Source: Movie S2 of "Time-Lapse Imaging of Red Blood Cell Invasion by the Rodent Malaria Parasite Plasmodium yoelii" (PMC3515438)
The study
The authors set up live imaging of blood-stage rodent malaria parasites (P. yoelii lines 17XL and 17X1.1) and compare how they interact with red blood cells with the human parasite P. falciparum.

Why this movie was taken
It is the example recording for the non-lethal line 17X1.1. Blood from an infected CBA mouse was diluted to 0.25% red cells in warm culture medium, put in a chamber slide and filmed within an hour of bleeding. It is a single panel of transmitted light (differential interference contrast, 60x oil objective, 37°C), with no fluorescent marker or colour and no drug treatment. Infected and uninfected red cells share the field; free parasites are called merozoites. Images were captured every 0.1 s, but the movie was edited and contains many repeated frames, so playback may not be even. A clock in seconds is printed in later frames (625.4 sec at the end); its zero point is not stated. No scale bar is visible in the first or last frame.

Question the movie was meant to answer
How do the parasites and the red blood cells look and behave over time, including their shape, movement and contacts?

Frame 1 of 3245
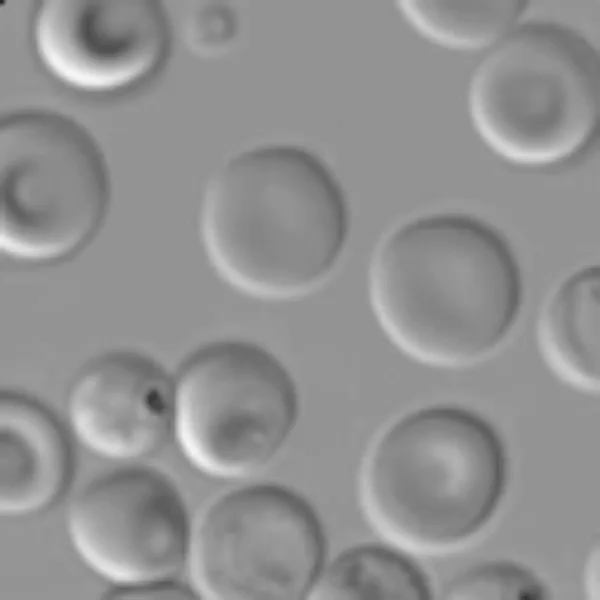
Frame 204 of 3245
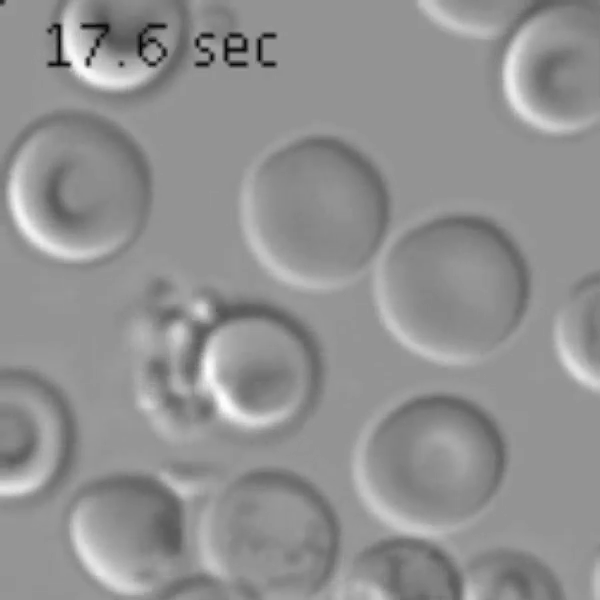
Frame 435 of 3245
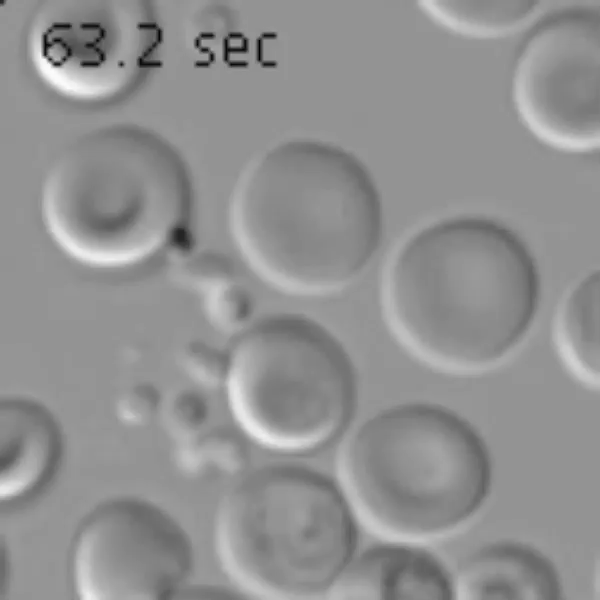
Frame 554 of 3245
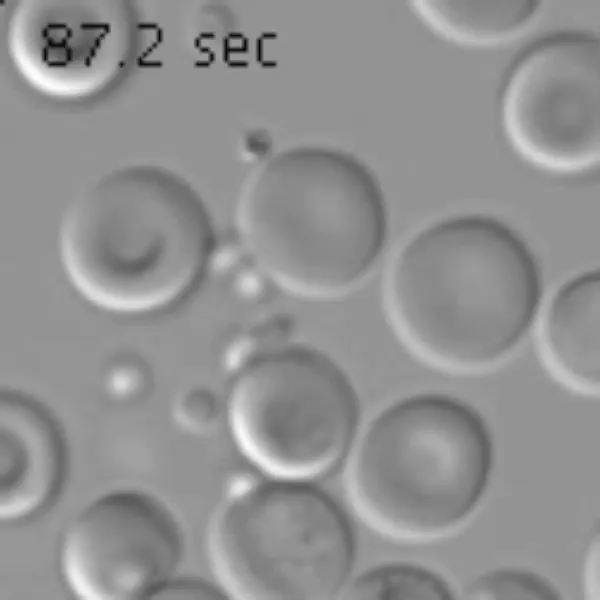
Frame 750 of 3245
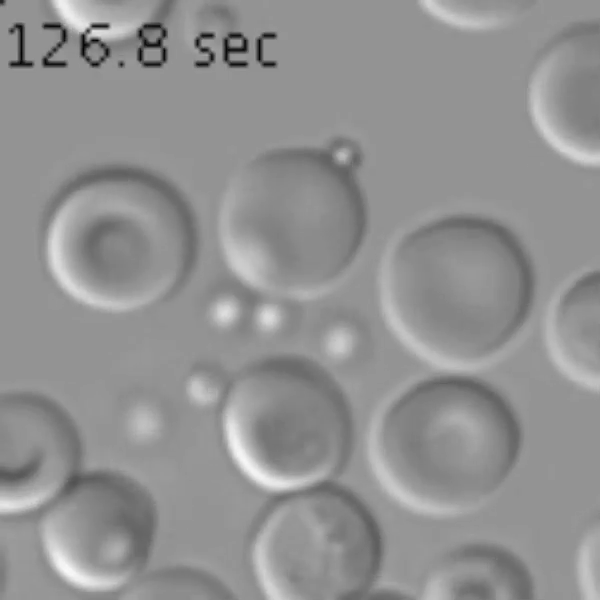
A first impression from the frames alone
Merozoites change from elongated ovals to spheres in about the first minute after egress. Seen: at 14 to 32 s most freed bodies are elongated, flattened ovals or rods. At 51 s round and oval forms coexist. By 63 to 69 s most are round, and by 87 to 127 s almost every resolved free body is a disc-like spot. The isolated merozoites still look round at 625 s. Tumbling alone should keep producing oval views, so the near-absence of ovals later argues for a real, one-way change across the population. Inference: relaxation of the pellicle or cortical cytoskeleton, an osmotic response to plasma or medium, or a maturation step tied to secretion of invasion proteins. The free P. falciparum merozoite is usually described as ovoid or pear-shaped and invades soon after release, so a slow rounding phase would be a notable difference in the rodent parasite. The notes treated this cautiously; the whole movie makes it the strongest candidate for something new.

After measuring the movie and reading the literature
Freed mouse malaria parasites turn round within minutes
In both recorded bursts opened here, mouse malaria parasites leave a red blood cell as elongated ovals and are round about one to two minutes later; this is real but is the headline result of the paper the movie comes from.

Malaria merozoites leave a ruptured red cell and must attach to and enter another. The first reader saw P. yoelii 17X1.1 merozoites emerge as flattened ovals and become spheres in about a minute. The shape change is there, in 2 of 2 P. yoelii egress events opened. A three-dimensional test cannot be run on these movies, and my automatic measurements failed: one showed no rounding, but it also scored visibly round bodies as elongated and was discarded. What remains is inspection, rough unblinded hand ellipses and the authors' own measurements.

The clock runs from rupture (inference from printed times). Hand-fitted length/width in S2 falls from 1.63 before 33 s to 1.20 at 33-70 s and 1.10 later (8, 9 and 8 outlines), while the short axis widens from 34 to 42 pixels. One isolated merozoite is oval at 20-37 s, again at 48 and 55 s, and round from about 59 s, staying so in sampled frames to 99 s. It also tumbles, so orientation alone explains some early short views. But tumbling should keep giving ovals, and one late merozoite is round in 16 of 16 frames between 337 and 625 s, sharp or defocused. In S1 (17XL), rods at 2-27 s become sharp round bodies by 60-77 s. In one P. falciparum movie I saw no such change, though ovoid views occur throughout. S4 starts too late to test.

The timing needs correcting: in S2 some ovals remain at 65-76 s and a few at 89-99 s; all resolved bodies are round at 127 s. That tail did not repeat in S1, and contact as its cause is untested.

The finding is the source paper's main result. Its abstract states the oval-to-sphere change over about 60 s. Figure 4 plots it; Table S2 gives 17X1.1 axes of 2.68 to 1.74 and 1.37 to 1.55 um and circularity 0.81 to 0.96, with P. falciparum near 0.92 throughout. Merozoites that never invade round up too, so rounding is not sufficient for invasion (inference). The authors report that ovals attach but were not seen to reorient, whereas spheres invade, and they already suggest cytoskeletal, osmotic and secretion causes. None is tested in what I read. They also cite older microscopy as consistent. The shape change is supported; its cause is open; as a discovery it scores low.

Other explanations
1. Tumbling alone (about 3%): contributes early, but the short axis widens (34 to 42 px; 1.37 to 1.55 um, Table S2) and 0 of 16 late views of one merozoite are oval.
2. Defocus alone (about 2%): many late S2 bodies are blurred, but S1 at 60-77 s and S2 late frames include sharp round bodies.
3. Osmotic swelling as the cause: proposed by the authors; no test here. Their 17X1.1 axes treated as a spheroid give about 2.6 um3 at 10 s and 2.2 um3 before invasion, so swelling is not required if the rods are round in section; if flattened, it is not excluded (inference).
4. Dying parasites rounding up: against, the paper reports that spherical merozoites are the ones that invade; non-invasive ones round too, so rounding does not by itself mark competence.

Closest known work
PMC3515438 (source, opened): same finding, movie, species contrast and proposed causes. Left as new: only the unproven late tail of ovals to about 99 s in one event. It cites electron microscopy of P. yoelii nigeriensis and a P. knowlesi movie as consistent (neither opened). PMC6033891 (P. knowlesi merozoites, keyword passages only): no shape-change passage returned; cites a 2015 P. yoelii merozoite isolation paper, not opened. PMC10393984 (P. knowlesi invasion, keyword passages only): calls P. falciparum merozoites smaller and more spherical; no rounding passage returned. PMC13212327 (review, keyword passages only): none returned.

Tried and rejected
Threshold segmentation merged or missed crowded merozoites and outlined red-cell interiors. Envelope contours gave S2 medians 1.69 (n=1), 1.81 (n=5), 1.93 (n=9) and S1 1.77, 1.89, 1.62 (n=2, 2, 4), i.e. no clear rounding; visibly round bodies scored 1.4-2.6 because outlines stretch along the DIC shear axis, so it fails its positive control. Hand ellipses were drawn knowing the hypothesis. No 3D, membrane-marker or perturbation test is possible here.

